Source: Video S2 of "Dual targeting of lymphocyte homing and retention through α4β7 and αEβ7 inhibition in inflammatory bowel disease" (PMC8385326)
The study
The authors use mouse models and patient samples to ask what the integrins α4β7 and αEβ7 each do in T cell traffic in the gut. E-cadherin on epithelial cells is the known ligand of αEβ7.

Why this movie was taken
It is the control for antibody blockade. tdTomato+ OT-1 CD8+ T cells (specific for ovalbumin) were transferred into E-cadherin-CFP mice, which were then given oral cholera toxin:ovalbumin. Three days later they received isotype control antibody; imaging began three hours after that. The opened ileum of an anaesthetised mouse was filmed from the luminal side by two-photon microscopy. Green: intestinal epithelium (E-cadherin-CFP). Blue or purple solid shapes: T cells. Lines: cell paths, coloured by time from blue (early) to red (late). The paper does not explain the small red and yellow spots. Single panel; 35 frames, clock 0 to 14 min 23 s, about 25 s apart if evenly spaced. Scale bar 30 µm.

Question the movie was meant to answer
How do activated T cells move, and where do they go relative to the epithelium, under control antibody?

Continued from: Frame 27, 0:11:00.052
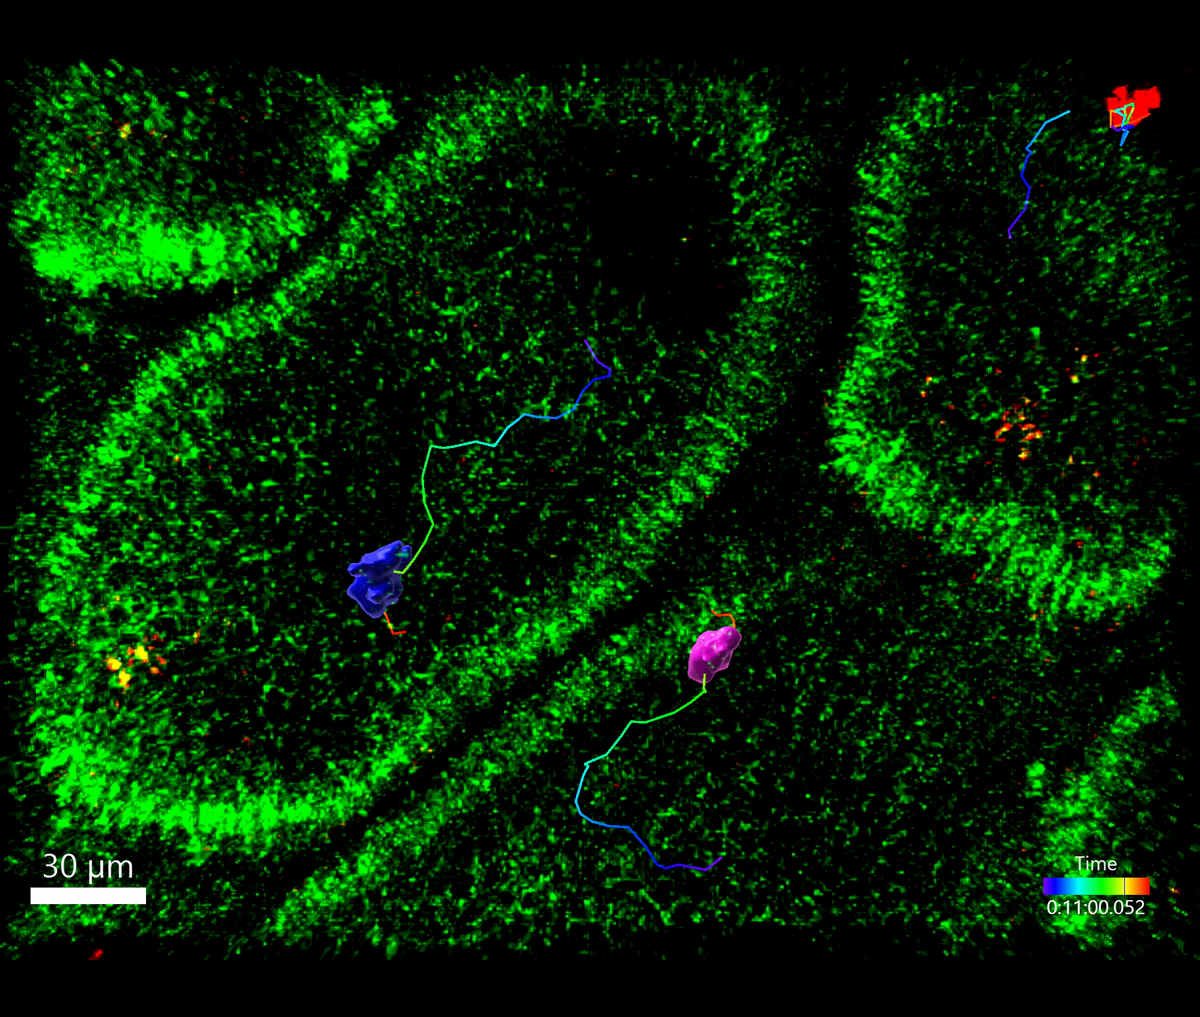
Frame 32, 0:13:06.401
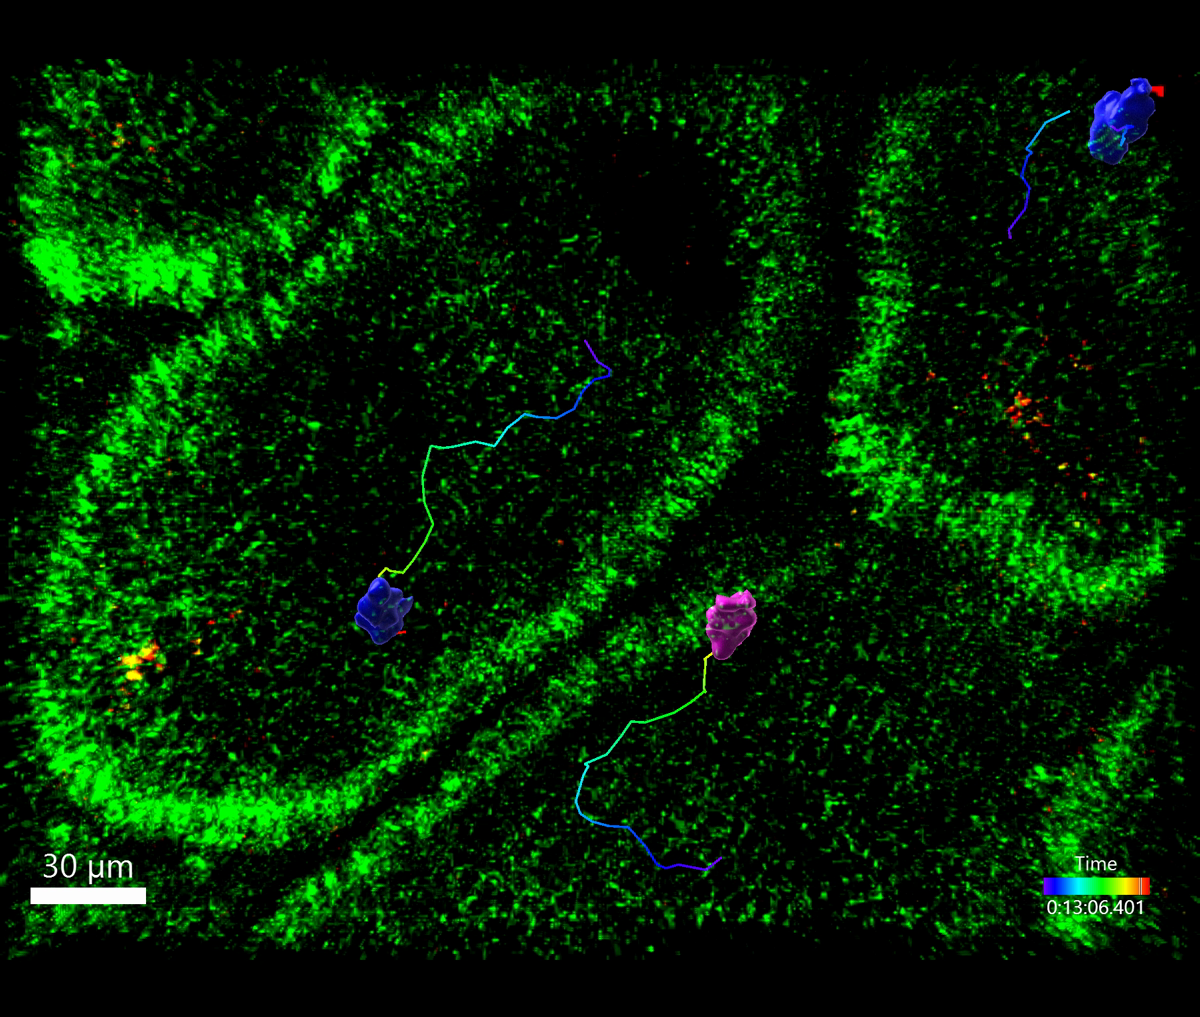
Both patrolling T cells are now lingering, moving only 8-9 µm net (about 4 µm/min) while still reshaping. The large villus cell advances mainly in the first 50 s, trailing a thin, knobbed process that then shortens, as expected of a rear tail (uropod) being retracted, probably by myosin. It next stretches crosswise to its path and gathers into a lumpy, compact form. Slowing therefore reflects lost persistence, not inactivity.

The lower villus cell lengthens toward the epithelium, draws back into a wedge, extends again, then broadens where the side-on band fades. Repeated probing at the epithelial base, or between its cells, would fit, but overlap in depth remains possible. A stop here cannot by itself be credited to αEβ7.

The third villus cell's smooth surface returns, so it did not die or leave. A separate blocky patch then lies beside it at about 12:41, so signal is present in two places at once. The patch probably marks a second, unrendered T cell, perhaps the one that crawled here earlier, though split-off signal is possible.

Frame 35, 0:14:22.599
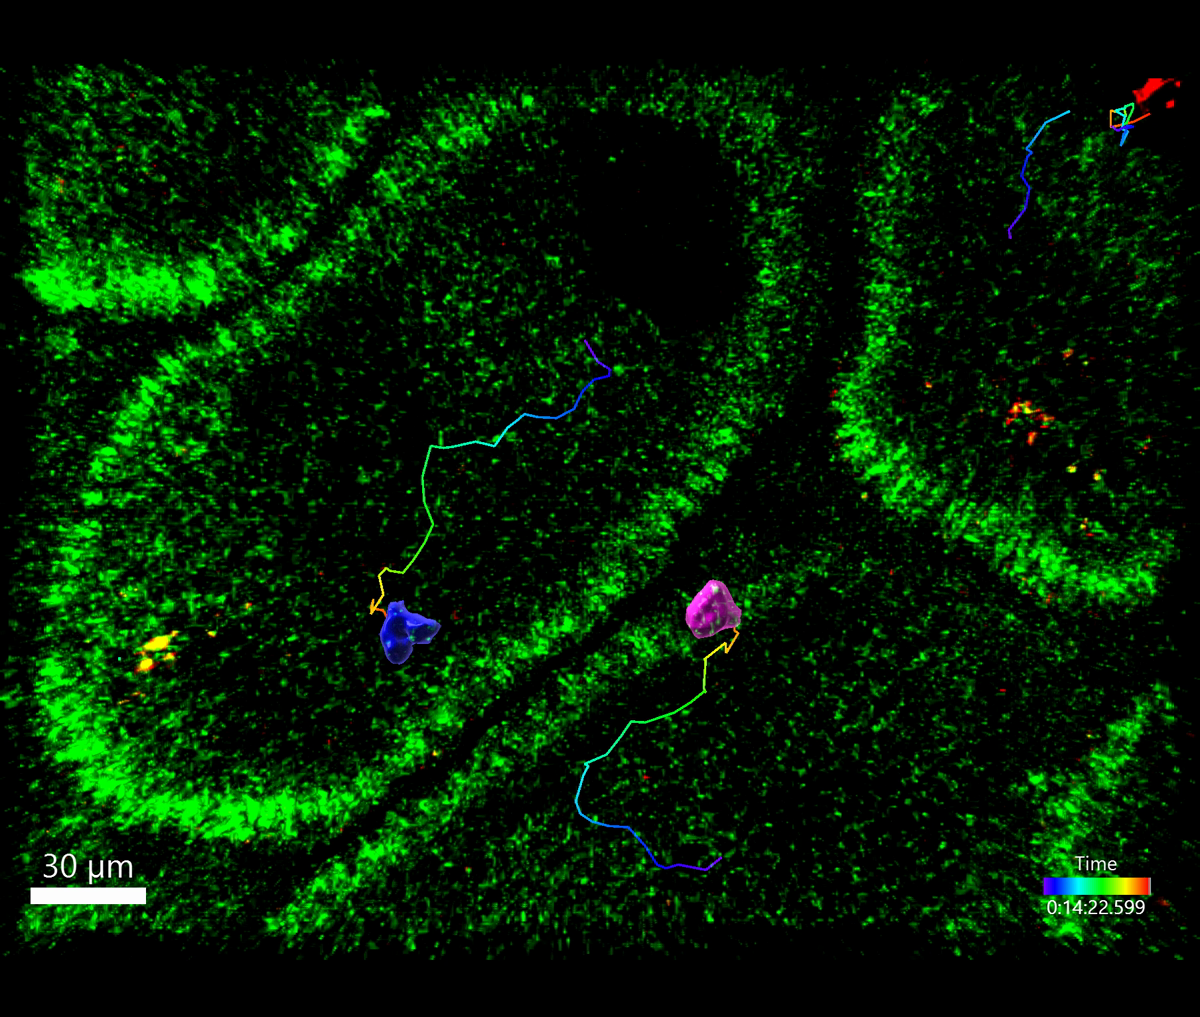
The two patrolling T cells end the film still slow and reshaping, but in different surroundings. The large villus cell barely moves at first, then shifts about 8 µm. Its track hooks and it spreads into diverging lobes as it turns toward the side-on epithelium bordering the cleft, with its centre still about 15 µm from that band. The honeycomb it had been approaching has faded to about a fifth of its starting signal, so whether the cell lies in lamina propria or beneath face-on epithelium is uncertain. Nearby tissue drifts only about 1-3 µm, so most of the move is its own.

The lower villus cell creeps 2-3 µm per step, about 6 µm in all. It draws two lobes into a compact wedge overlying the fading side-on epithelial band. It may be wedged at the basal side or between epithelial cells, but depth overlap remains possible.

The third villus cell's track, uncovered as its surface vanishes at the field edge, is a tangle about 12 µm across, which supports confinement. An unrendered patch, possibly tdTomato, persists beside it, so death is not shown.

Control T cells thus switch between roaming and lingering; αEβ7's role can be judged only against cells with αE blocked.

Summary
Activated OT-1 CD8+ T cells patrol the ileal villi by intermittent amoeboid crawling. They repeatedly lengthen, fork, choose one front and gather in the rear, which fits actin protrusion and myosin contraction, though neither is labelled. The two main cells each cover about 125 µm of path (around 9 µm/min), with net travel near 90 µm (large villus) and 65 µm (lower villus).

The lower villus cell turns after about 3:23, runs beside the side-on epithelium around 7:12, reaches its inner edge near 11:00 and ends overlying it at 14:22. The large villus cell crosses the probable lamina propria toward the face-on epithelium, travels fastest from about 7 to 9 min, slows after about 9:20, and finally turns toward the cleft-side epithelium without reaching it. In a third villus, one cell travels nearly 40 µm to a confined neighbour by 5:30; afterwards one main surface is followed.

Side-on E-cadherin bands persist, most keeping three-quarters or more of their signal, but the honeycomb fades steadily to about a fifth. A change in depth best explains a loss so much greater there; bleaching may add to it.

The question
The movie answers the question partly. How control cells move is clear from 0:00 to 11:00: they roam with turns, pauses and changes of shape, while another cell stays confined. Where they go is less clear. Two cells approach the epithelium, and the lower villus cell reaches it (11:00, 14:22). In the last frames E-cadherin specks show across that cell's surface, but the large villus cell carried specks from the first frame, far from any side-on band, so they do not prove entry. The flattened view cannot separate crossing the base from overlying it. With so few cells and no blocked cells here, αEβ7's role remains untested.

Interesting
1. Both travelling T cells lose net speed after about 9:20, from roughly 7-12 to 4-6 µm/min, though they keep reshaping; only one is then at a side-on band. Epithelial contact could hold that cell, but warming failure, light damage or chance could slow both. Contact through αEβ7 need not act as a brake: in organoid co-culture, lymphocytes lacking αE crawled more slowly (PMC8152227). Confidence in the slowing is fairly high; in its cause, low. Plot speed against three-dimensional distance to the epithelium in many cells, with and without blockade.

2. The travelling cell in the third villus approaches a confined cell before its own surface is lost. The shared surface later swells, and at 12:41 a second patch of signal lies beside it, so both cells probably stay. A shared niche, such as an antigen-presenting cell or chemokine source, could draw and hold both. Confidence is low, because the site lies at the field edge. Label CD11c+ cells, use a calcium reporter and compare T cells of irrelevant specificity.

3. Several villi shift together. The large villus's outer left border and spot cluster move inward about 8 and 16 µm while its opposite border moves outward about 3 µm, and the borders of two neighbouring villi draw back 5-10 µm. With the honeycomb fading, a change in the depth or tilt of the imaged slice is likelier than contraction of one villus, though smooth muscle could contribute. Confidence is high for movement, low for its cause. Label smooth muscle, image depth stacks and recalculate the tracks relative to tissue.

